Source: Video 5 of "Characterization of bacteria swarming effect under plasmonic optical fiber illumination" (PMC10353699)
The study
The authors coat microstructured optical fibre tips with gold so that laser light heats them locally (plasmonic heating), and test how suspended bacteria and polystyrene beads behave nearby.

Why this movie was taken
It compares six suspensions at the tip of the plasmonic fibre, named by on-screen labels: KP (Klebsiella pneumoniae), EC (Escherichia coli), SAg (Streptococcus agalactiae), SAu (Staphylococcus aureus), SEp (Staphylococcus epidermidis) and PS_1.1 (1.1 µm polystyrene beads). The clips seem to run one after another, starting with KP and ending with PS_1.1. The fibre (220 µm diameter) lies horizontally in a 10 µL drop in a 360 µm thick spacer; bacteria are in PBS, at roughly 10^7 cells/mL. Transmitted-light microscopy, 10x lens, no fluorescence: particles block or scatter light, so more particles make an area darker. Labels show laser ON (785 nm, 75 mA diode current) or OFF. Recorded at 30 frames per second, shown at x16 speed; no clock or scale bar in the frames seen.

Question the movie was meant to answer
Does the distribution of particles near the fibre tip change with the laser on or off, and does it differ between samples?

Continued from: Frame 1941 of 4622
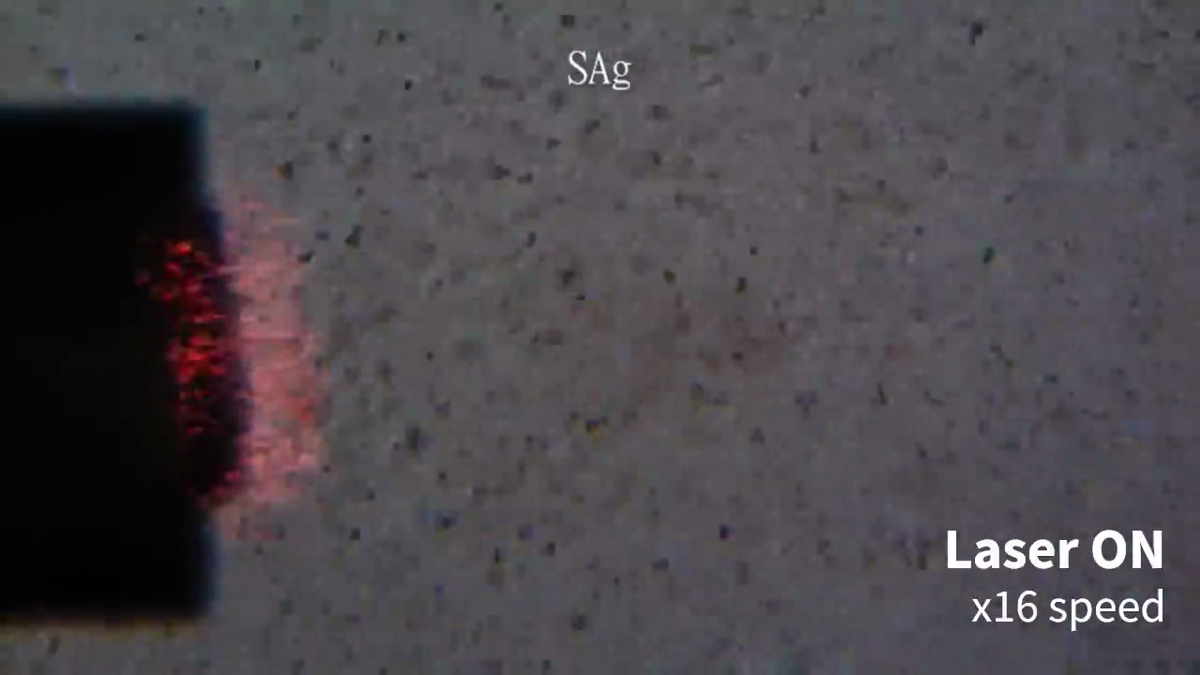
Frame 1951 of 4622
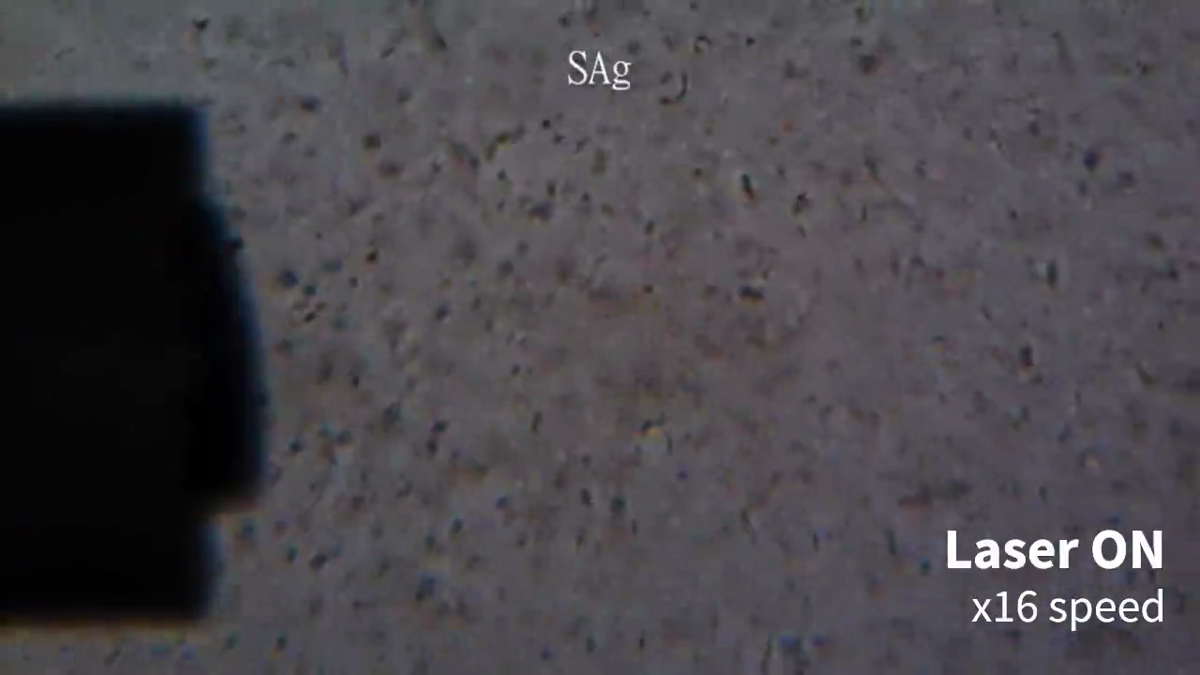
Heating has stopped, judging by the lost glow despite the ON label, and the uncovered water holds separate *S. agalactiae* grains right up to the tip. There is no compact band, and no pale gap like the ones beside the two rods. This argues against a hidden *E. coli*-like band; in the seconds since switch-off, these non-motile cocci could hardly have diffused out of one. At most, grains are somewhat denser within about 150 µm of the tip.

Heat-driven flow dies away at once. Under the laser the cocci's pattern was replaced from one 4 s step to the next; over the next 3 s many grains near the tip can be followed, mostly drifting together by only a few micrometres. They also look sharper, as the rods did when their flow stopped. Inflow had therefore arrived without effective trapping, perhaps because chains settled or responded differently to the temperature gradient.

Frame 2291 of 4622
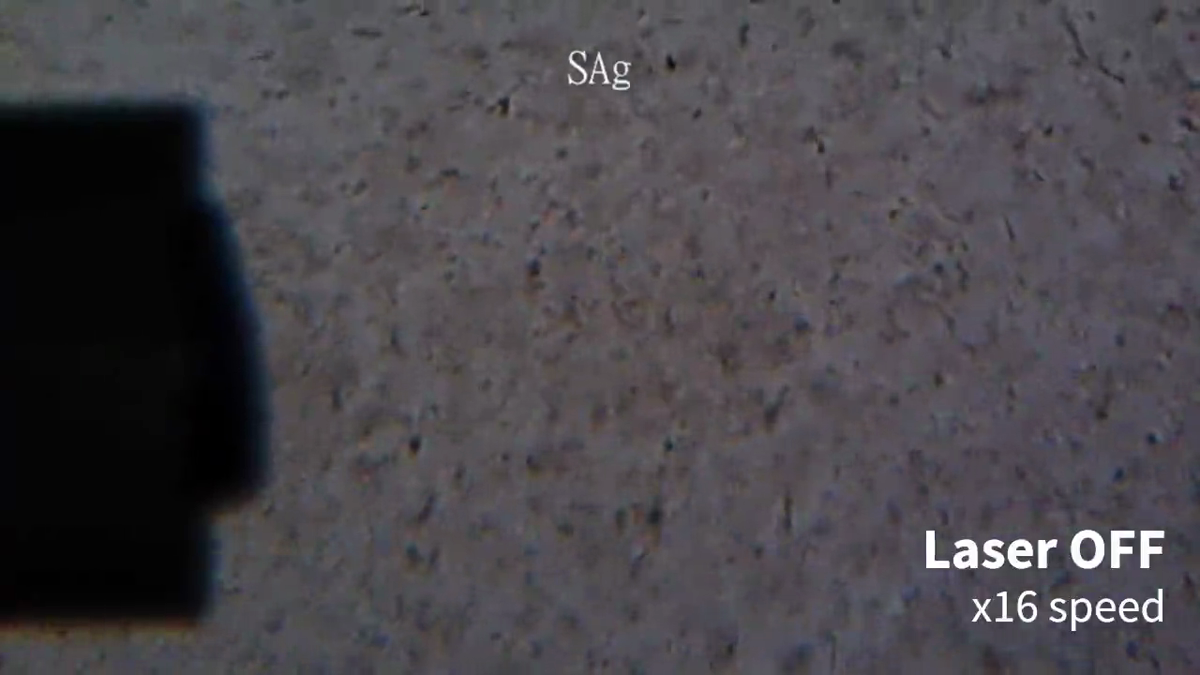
Without heating, the *S. agalactiae* suspension stays dispersed for about 3 min of real time, and no cloud comes apart as it did for both rods. This strengthens the case that heating never built a lasting store of cocci at the tip. The slight excess of grains there is now hard to see, with those near the face paler and finer, so any gathering was weak and short-lived.

The whole suspension drifts together, by about 15 µm obliquely away from the face over the interval, or roughly 0.1 µm/s. Most grains cannot be followed from one half-minute to the next, yet their overall number looks similar. Non-motile cells are therefore probably still passing through the focal plane by settling or this drift, with others replacing them. That continued supply makes loss of chains by settling a less convincing reason for the failed collection.

More grains now appear as bent threads, roughly 10-20 µm long, consistent with streptococcal chains. Growth in PBS is unlikely, so chains have probably turned or moved into focus.

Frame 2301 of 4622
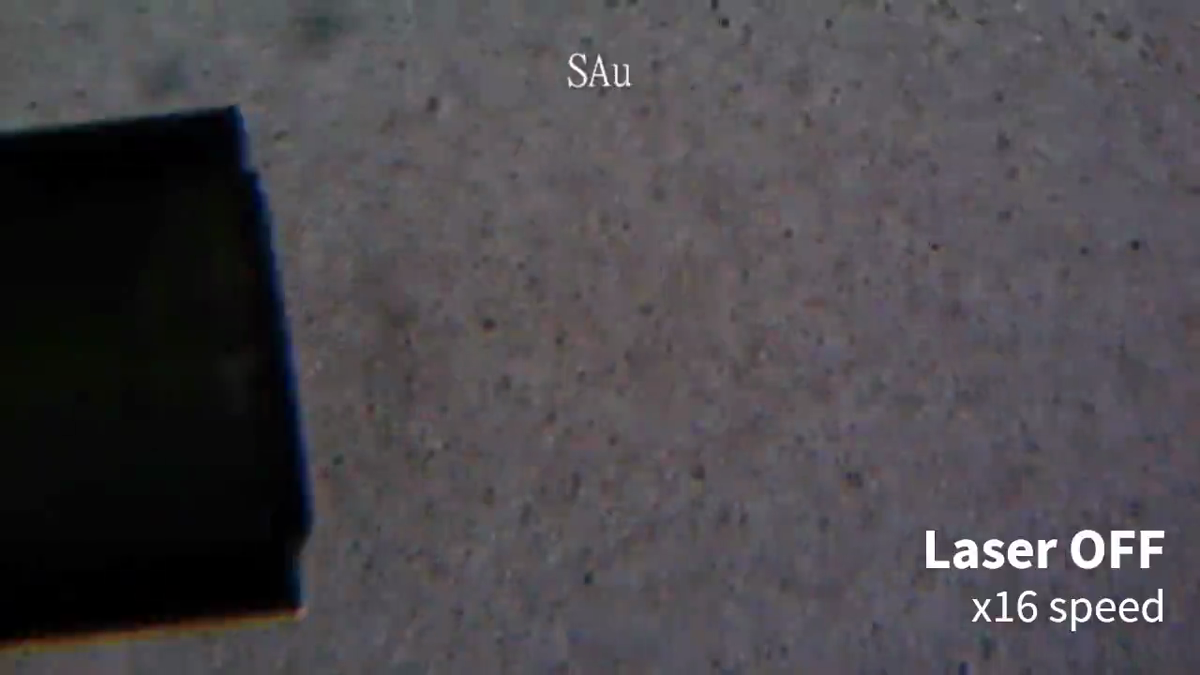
The movie has cut to an unheated drop of *Staphylococcus aureus*, so the loss of the streptococcal threads is a change of sample. These non-motile cocci are about 1 µm across and divide in successive perpendicular planes, which tends to produce clusters rather than chains. That fits the finer, rounder grains here; the larger dark dots are probably clusters. Close in size to the 1.1 µm beads, single cells will help separate the effect of size from that of a bacterial surface.

The cocci reach the tip without a compact cloud. Over nearly 4 s of real time, several grains near it barely move, so little flow is evident. A faint, diffuse darker patch already lies about 40-50 µm from the face, perhaps out-of-focus cells or a remnant of earlier heating; later gathering must be judged against it.

This tip is sharper than the *S. agalactiae* one was at the end, so my claim that those cocci failed to collect is less secure: focus may have hidden some gathering.

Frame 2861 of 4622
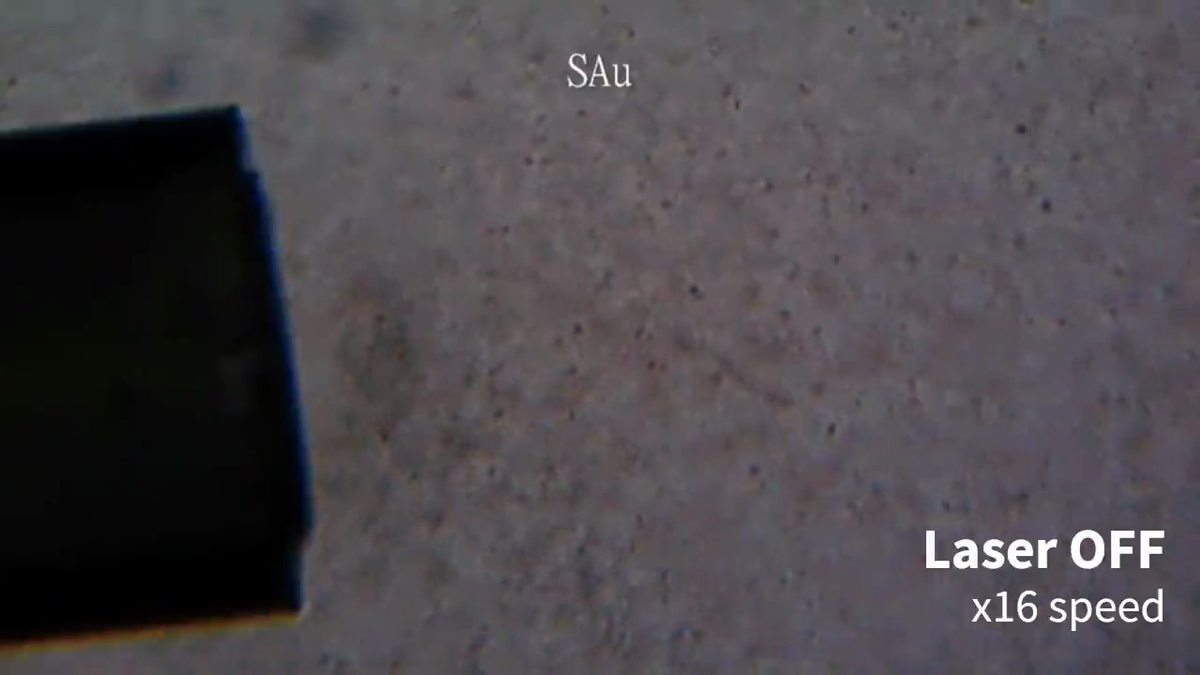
Heating does gather *S. aureus*, though only weakly. Within about 10 s of real time of the light appearing, the faint patch that was already in front of the gold face becomes darker and more compact, while the dispersed grain softens as it did for the rods. Over the rest of the 3 min of heating the patch gains little more, so arrival and loss probably balance early. A pale gap roughly 25 µm wide separates it from the face, as in *E. coli*; outward thermophoresis or flow turning away from the tip could keep it clear. Round, non-motile cocci can therefore be collected, so being a coccus cannot by itself explain the poor gathering of *S. agalactiae*; chains, focus or heating strength remain possible.

The glow then disappears before the label changes, and the patch resolves into dark grains, some trailing toward the fibre's lower corner. Over about 110 s it widens and pales but remains clearer than before heating. The dispersed cocci show almost no net drift in this drop, so diffusion and slow settling probably do most of the dispersing. This persistence makes leftover cells from earlier heating a plausible source of the initial patch.

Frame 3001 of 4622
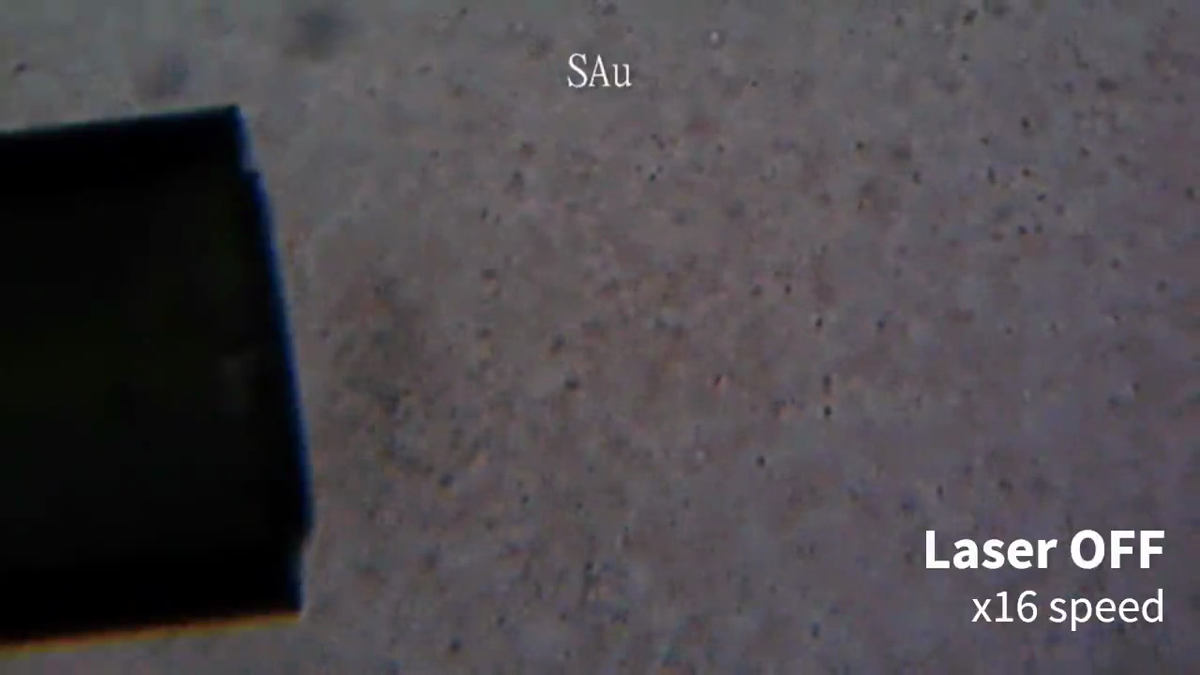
Without heating, the *S. aureus* patch keeps loosening but does not vanish over about 75 s more of real time, roughly 3 min after the glow went. It first breaks into a ragged group of grains, then softens into a paler shade about 40 µm from the face, with grains trailing toward the fibre's lower corner. Its densest part pales while its total darkening barely falls, so the cocci are spreading within the region rather than leaving it. Across the suspension, much of the grain pattern can still be recognised from one 12 s step to the next, so individual cocci or small clusters are moving only slowly through the focal plane.

Diffusion would carry a single 1 µm coccus only about 8 µm in this time, and settling a few micrometres, which fits such slow loss. The much denser *Klebsiella* cloud came apart over a similar period, but in a drop that was also drifting; a weaker gathering probably has too little excess weight to sink collectively. This slowness again favours leftover cells as the source of the patch seen before heating, though a fixed out-of-focus deposit could contribute to the lingering shade.

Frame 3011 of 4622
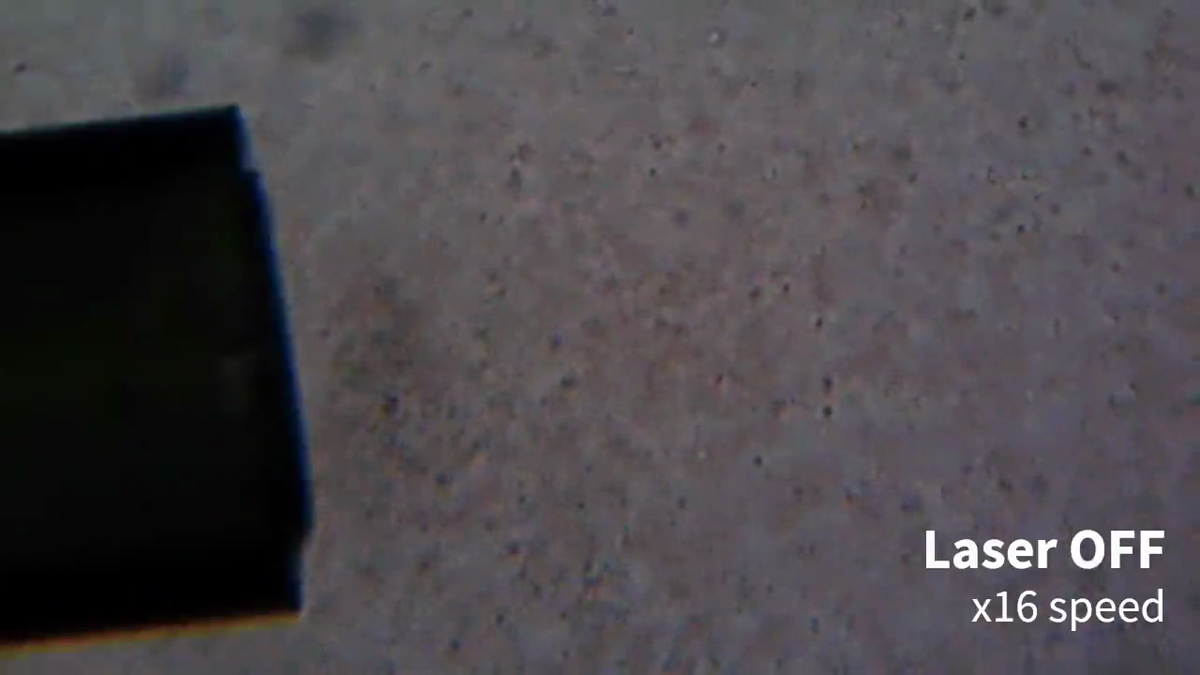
Little changes over about 5 s of real time: the *S. aureus* patch lingers about 40 µm from the face, with only a few grains within it appearing darker or fainter, and the pale gap beside it stays open. Beyond the patch, many individual cocci or small clusters can be followed, moving no more than about 1-3 µm and not all in one direction. A non-swimming 1 µm sphere should wander about 2 µm in this time, so Brownian motion accounts for most of this, perhaps with a very slow drift. The heat-driven circulation has evidently died away, leaving no fast route out of the patch, which fits its slow loss.

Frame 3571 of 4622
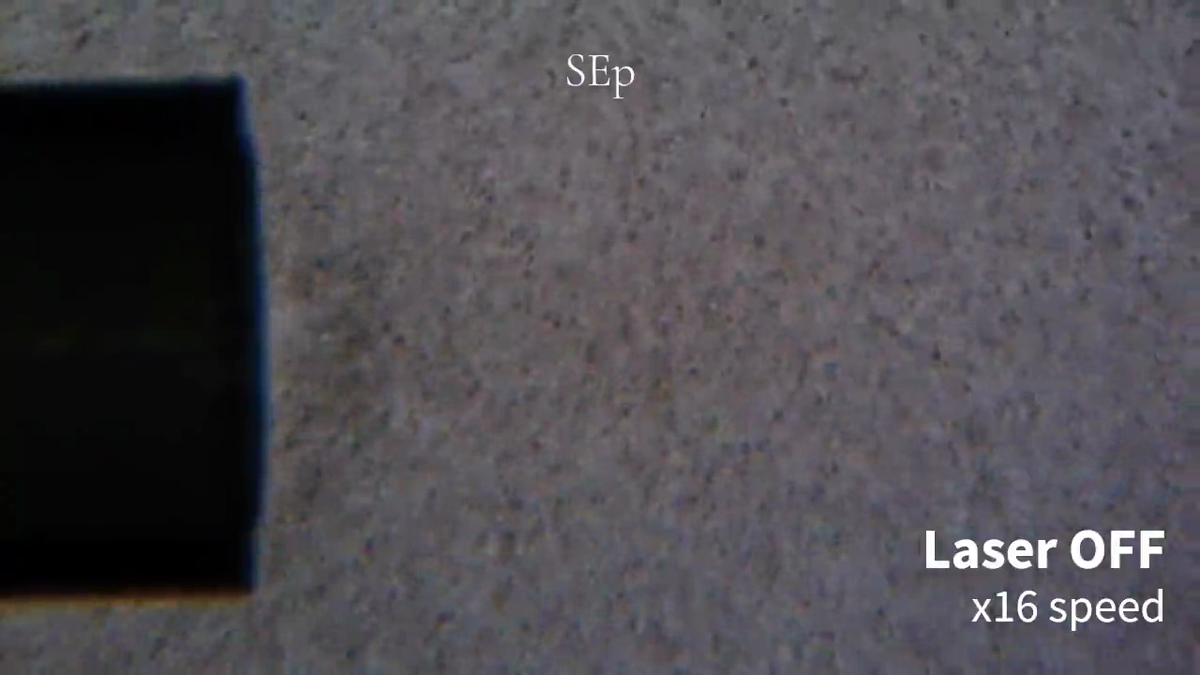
Heating collects *Staphylococcus epidermidis* too, so the gathering extends to a second non-motile, cluster-forming coccus of about 1 µm. In this new, finely and densely grained drop, a pale dome clears against the lit gold face within about 10-20 s of real time, with only a faint excess of cocci beyond it. A darker patch then builds at the dome's outer edge, distinct after about 75 s and still gaining when heating ends near 3 min. This gradual growth contrasts with *S. aureus*, which levelled off within seconds; a denser suspension or slower loss could explain it. Inflow that turns away at the tip, or is opposed by outward thermophoresis, could leave the dome clear.

Once the glow goes, the patch briefly stands out as a compact mass about 70 µm long. Over 50-100 s it breaks into grains, spreads and pales, and cocci refill most of the roughly 20 µm gap. Diffusion alone would carry them about 9 µm, but the whole suspension is also drifting along the face at about 0.12 µm/s, over 10 µm in this time, which helps mix them. Refilling supports a cell-poor gap, though a shrinking bubble remains possible. *S. aureus* kept its gap longer in a drop with almost no drift, so no species difference is needed.

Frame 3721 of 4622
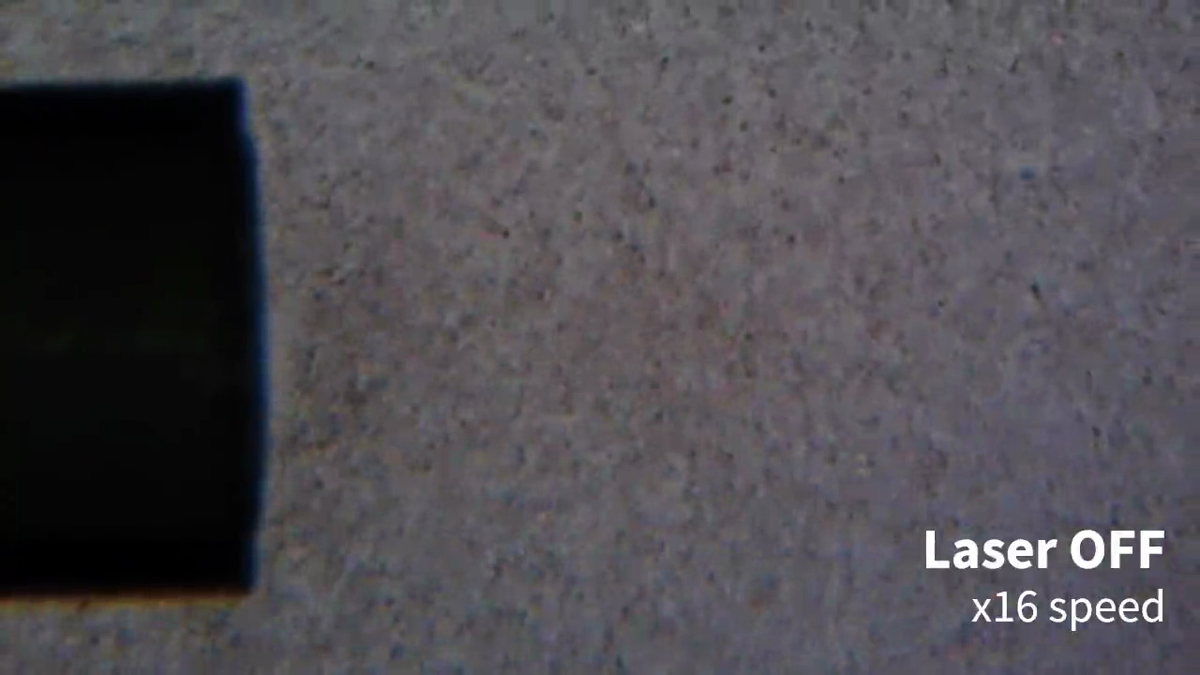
The *S. epidermidis* patch keeps fading without heat, but slowly: over about 80 s of real time it shrinks to a faint shade of grains, mostly in front of the lower half of the face and roughly 20-45 µm from it. The cocci do not return to the compact mass, and the narrow paler strip by the face is no longer clearly set apart. The sample name is gone, but the unchanged fibre and grain suggest the same drop.

Away from the tip, the dispersed cocci move as a body along the direction of the face, at about 0.1 µm/s, or roughly 10 µm over the interval. The more distinct dark grains, probably small clusters, mostly shift by 20 µm or less. Such shared, steady travel is residual drift in the drop rather than diffusion, which would scatter single cocci by about 8 µm in all directions. It can carry the patch apart without any swimming. Liquid next to the fibre probably moves more slowly, which could let the remnant linger; a few cocci stuck together or to a surface could do the same.

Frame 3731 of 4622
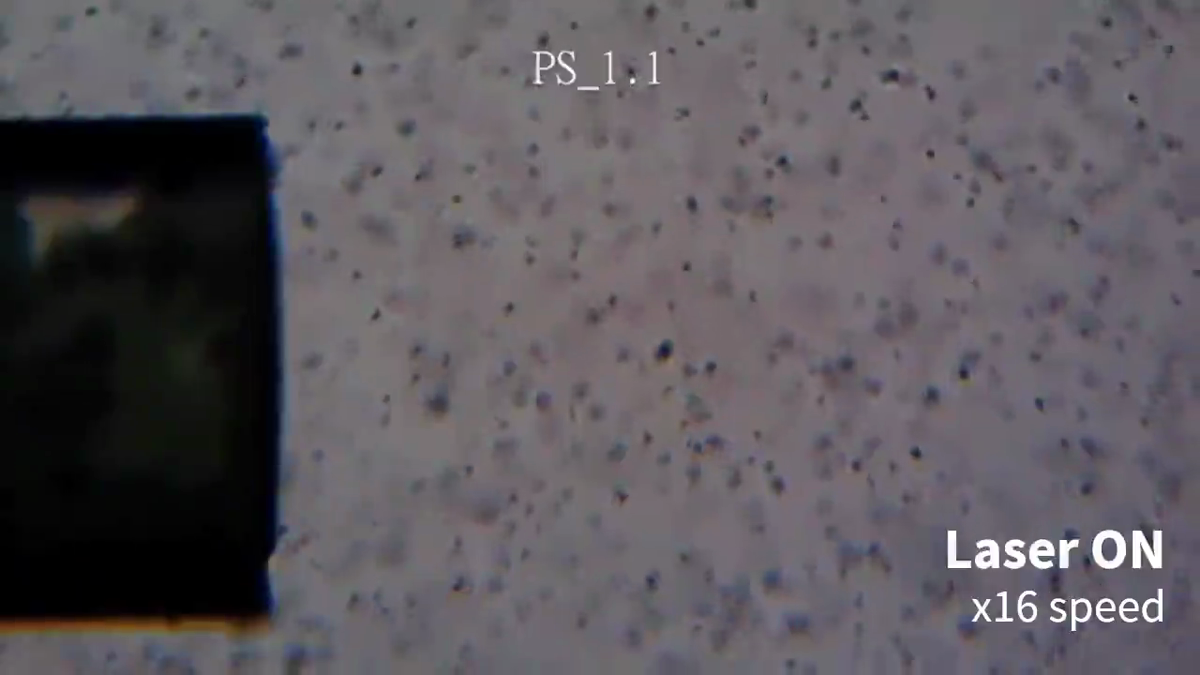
The movie has moved on to 1.1 µm polystyrene beads, so the loss of the *S. epidermidis* remnant is a change of sample. The beads cannot swim, grow or alter a living surface, so they test what heat and fluid can do alone, at about the size of a single coccus. They are spread through the liquid near the tip, some sharp and others blurred at other depths, with no cloud and no distinct cleared dome at the face.

The label reads ON, but this is probably the unheated baseline, as with *Klebsiella*. There is no laser glow at the face, and several beads near it can be followed for almost 3 s of real time, shifting only about 1 µm. Brownian motion accounts for that, so strong circulation has not begun. Polystyrene refracts light more strongly than bacteria do, so individual beads stand out, and their apparent number cannot be compared directly with the bacterial grain.

